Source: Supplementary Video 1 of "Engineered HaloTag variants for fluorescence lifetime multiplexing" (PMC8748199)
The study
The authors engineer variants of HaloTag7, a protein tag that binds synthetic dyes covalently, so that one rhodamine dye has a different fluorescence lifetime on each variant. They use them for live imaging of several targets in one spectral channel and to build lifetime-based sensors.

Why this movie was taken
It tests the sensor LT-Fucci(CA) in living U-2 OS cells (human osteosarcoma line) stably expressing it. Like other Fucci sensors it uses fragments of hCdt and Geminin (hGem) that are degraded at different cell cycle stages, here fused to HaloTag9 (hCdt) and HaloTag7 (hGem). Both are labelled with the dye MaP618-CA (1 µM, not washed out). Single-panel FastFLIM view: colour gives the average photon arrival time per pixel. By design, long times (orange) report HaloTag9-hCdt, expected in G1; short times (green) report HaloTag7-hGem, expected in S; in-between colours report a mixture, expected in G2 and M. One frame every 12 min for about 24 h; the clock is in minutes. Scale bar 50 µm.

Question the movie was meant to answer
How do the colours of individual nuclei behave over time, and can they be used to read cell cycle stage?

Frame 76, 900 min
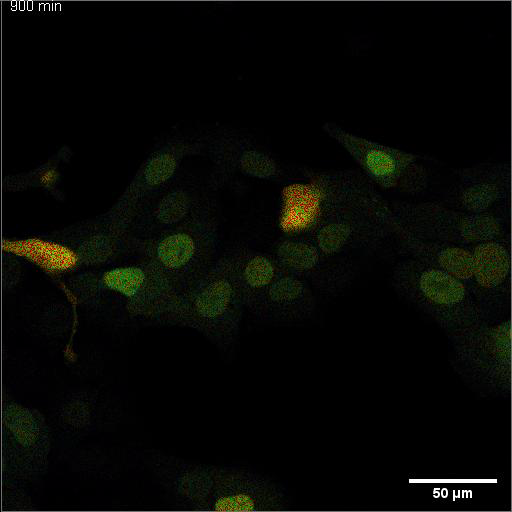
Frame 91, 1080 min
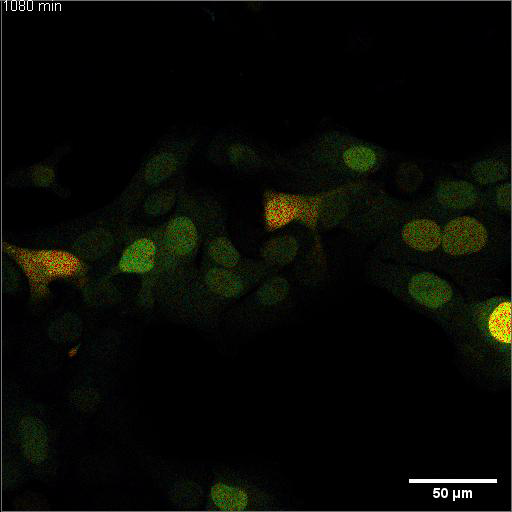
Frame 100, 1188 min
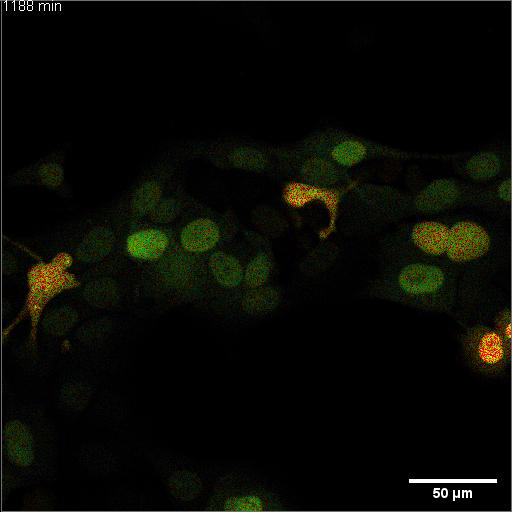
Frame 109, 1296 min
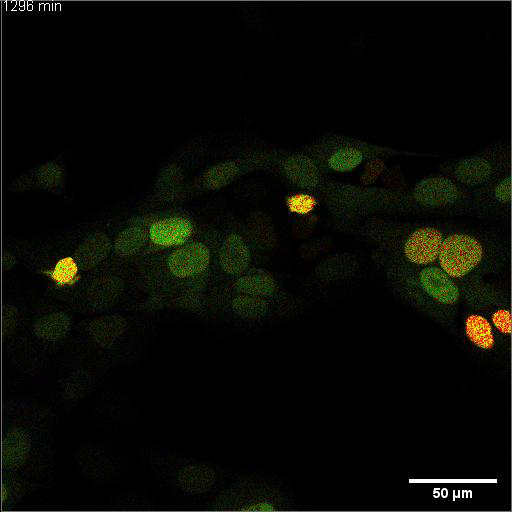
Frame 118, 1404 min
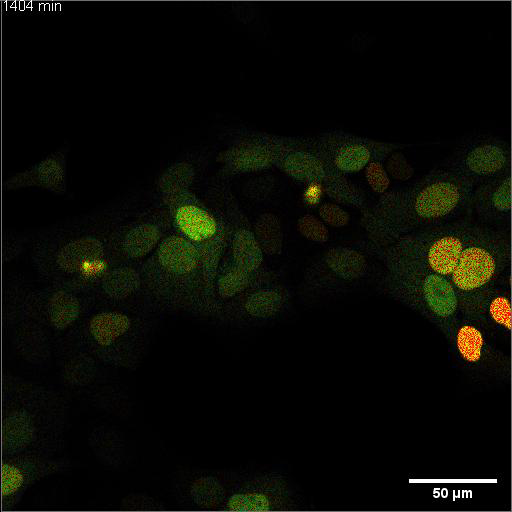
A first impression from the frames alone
Probable binucleate cell spends many hours in a mixed state and then loses both nuclear borders within one frame interval. Seen: the two nuclei brighten and lengthen in lifetime together, mainly after 936 min, and stay paired until 1404 min. At 1416 min both borders are gone and one continuous body is filled; at 1428 min it is an angular body about 45 µm across, not yet round. Known: shared cytoplasm can synchronise CDK1 activation. Inference: this is one binucleate, probably tetraploid cell with a long G2-like state of about 8 h or more. It would show that two nuclei in one cytoplasm keep matched sensor content. The angular outline leaves room for delayed rounding or an abnormal mitosis.

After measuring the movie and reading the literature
Two-nucleus cell enters mitosis with both nuclei together
In one cell that appears to hold two nuclei, both nuclear boundaries dissolve within the same 12 minutes, which is what is expected of a two-nucleus cell starting to divide.

What could not be tested comes first: there is no membrane or DNA marker, ploidy is unknown, and the movie ends one interval after the event. One control also went against the first reading.

The observation holds for the one cell in question. Two touching nuclei at the right travel as a pair from about frame 58 to 118. They brighten about fivefold and move from nearly green to yellow, short of the orange of G1 nuclei. Their brightness ratio averages 1.00, though it drifts from 0.90 to 1.08. The match is in concentration; the right nucleus holds more in total.

That match means less than it seems. In 4 of 4 pairs of separate daughter nuclei, in three movies, brightness changes correlate at 0.84-0.93 and colours differ by only 0.014-0.016, as good as in the pair (0.86 and 0.017). Only the mean brightness ratio is closer to one. Matched traces therefore cannot show a common cytoplasm.

The breakdown can. Between frames 118 and 119 both borders vanish, the dip between the nuclei disappears, and one seamless body of even colour remains. The green neighbour is unchanged. By frame 120 the body has contracted, though it is still three-cornered.

That outline is mostly ordinary. Of 6 mononucleate breakdowns that led to division, 5 were angular in the first frame. In the second frame only 1 of 6 was still clearly blunt-triangular, so this cell is among the slower ones. A lobed or multinucleate cell in movie 2 was also elongated for two frames before it rounded and split. An abnormal mitosis remains possible. Two dying cells leak over many frames instead.

The best reading is a spontaneous binucleate cell entering mitosis with both nuclei together, at about 87%. Two sister cells entering together is the main rival, at about 8%. Tetraploidy and CDK1 coupling are not tested.

A specially long G2 is not supported. The ratio stays above 0.45 for about 7.5 h, but the start is off-screen, the cut-off is arbitrary, and the one mononucleate comparison lasts at least 5.2 h and is cut off too.

The paper's Fucci figures and supplement do not show this cell. Mitotic entry of binucleate cancer cells is known from live imaging. What remains is one ordinary example with a new sensor.

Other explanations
1. Two closely apposed sister cells entering mitosis together (about 8%, raised after the control). For: no membrane marker; separate sisters have matched traces too (4 of 4 pairs). Against: no seam or second body at 119 or 120, even colour, and breakdown in the same 12 min. 2. Nuclear rupture or dying cell (about 3%). For: two orange cells here leak sensor and later shrink to bright debris; the last body is still angular. Against: 2 of 2 leak gradually with the nucleus brighter for many frames, while here both nuclei empty in one interval. 3. One deeply lobed nucleus (about 2%). For: movie 2 has such a cell. Against: two separate outlines in frames 85-92. 4. Focus, splice or scaling artefact: against, neighbours unchanged in frames 118-120 and those frames are not repeats.

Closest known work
Nearest opened: PMC3208627 (passages): binucleate HCT116, H1299 and HeLa cells, made with cytochalasin B, entered mitosis in 86-91% by live imaging with H2B. Same: binucleate cancer cells enter mitosis. Differs: induced, no Fucci or lifetime readout; the passages read do not compare timing between nuclei. PMC5355243 (opened, passages): binucleate HBEC and MeT5A cells divide bipolar or multipolar after asbestos; no Fucci. PMC4891019 (opened, passages): a binucleate LC-HK2 cell enters multipolar mitosis. PMC9081338 (opened, passages): Fucci cardiomyocytes become binucleate; geminin drops with nuclear envelope breakdown; no binucleate cell was seen to divide. PMC12008674 (not opened, abstract only): gradual CDK1 activation in G2. Classic cell-fusion work (Rao and Johnson) on mitotic synchrony is established knowledge, not checked here. Left as new: only one spontaneous U-2 OS example with a lifetime Fucci sensor. My searches found no such trace in print, which is a weak test.

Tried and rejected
The first same-movie sister control failed: both trackers jumped onto one nucleus. Repeated with a tracker that forbids sharing, it worked on 4 pairs (1 in movie 1, 1 in movie 2, 2 in movie 3) and removed the claim that matched traces indicate shared cytoplasm. The pairs differ from the binucleate cell in cycle stage and, for 3 of 4, in sensor. The right-edge bright cell leaves the field, so gives no G2 length. The first bottom-left track jumped cells before frame 16; the second stayed in place for 24 of 28 frames, but its measured area steps from about 930 to 1400 px. Summed body signal falls after breakdown (378k, 254k, 203k) but also in a mononucleate control (64k, 56k, 34k), so it is not read as degradation. Areas of touching nuclei are noisy in early frames.

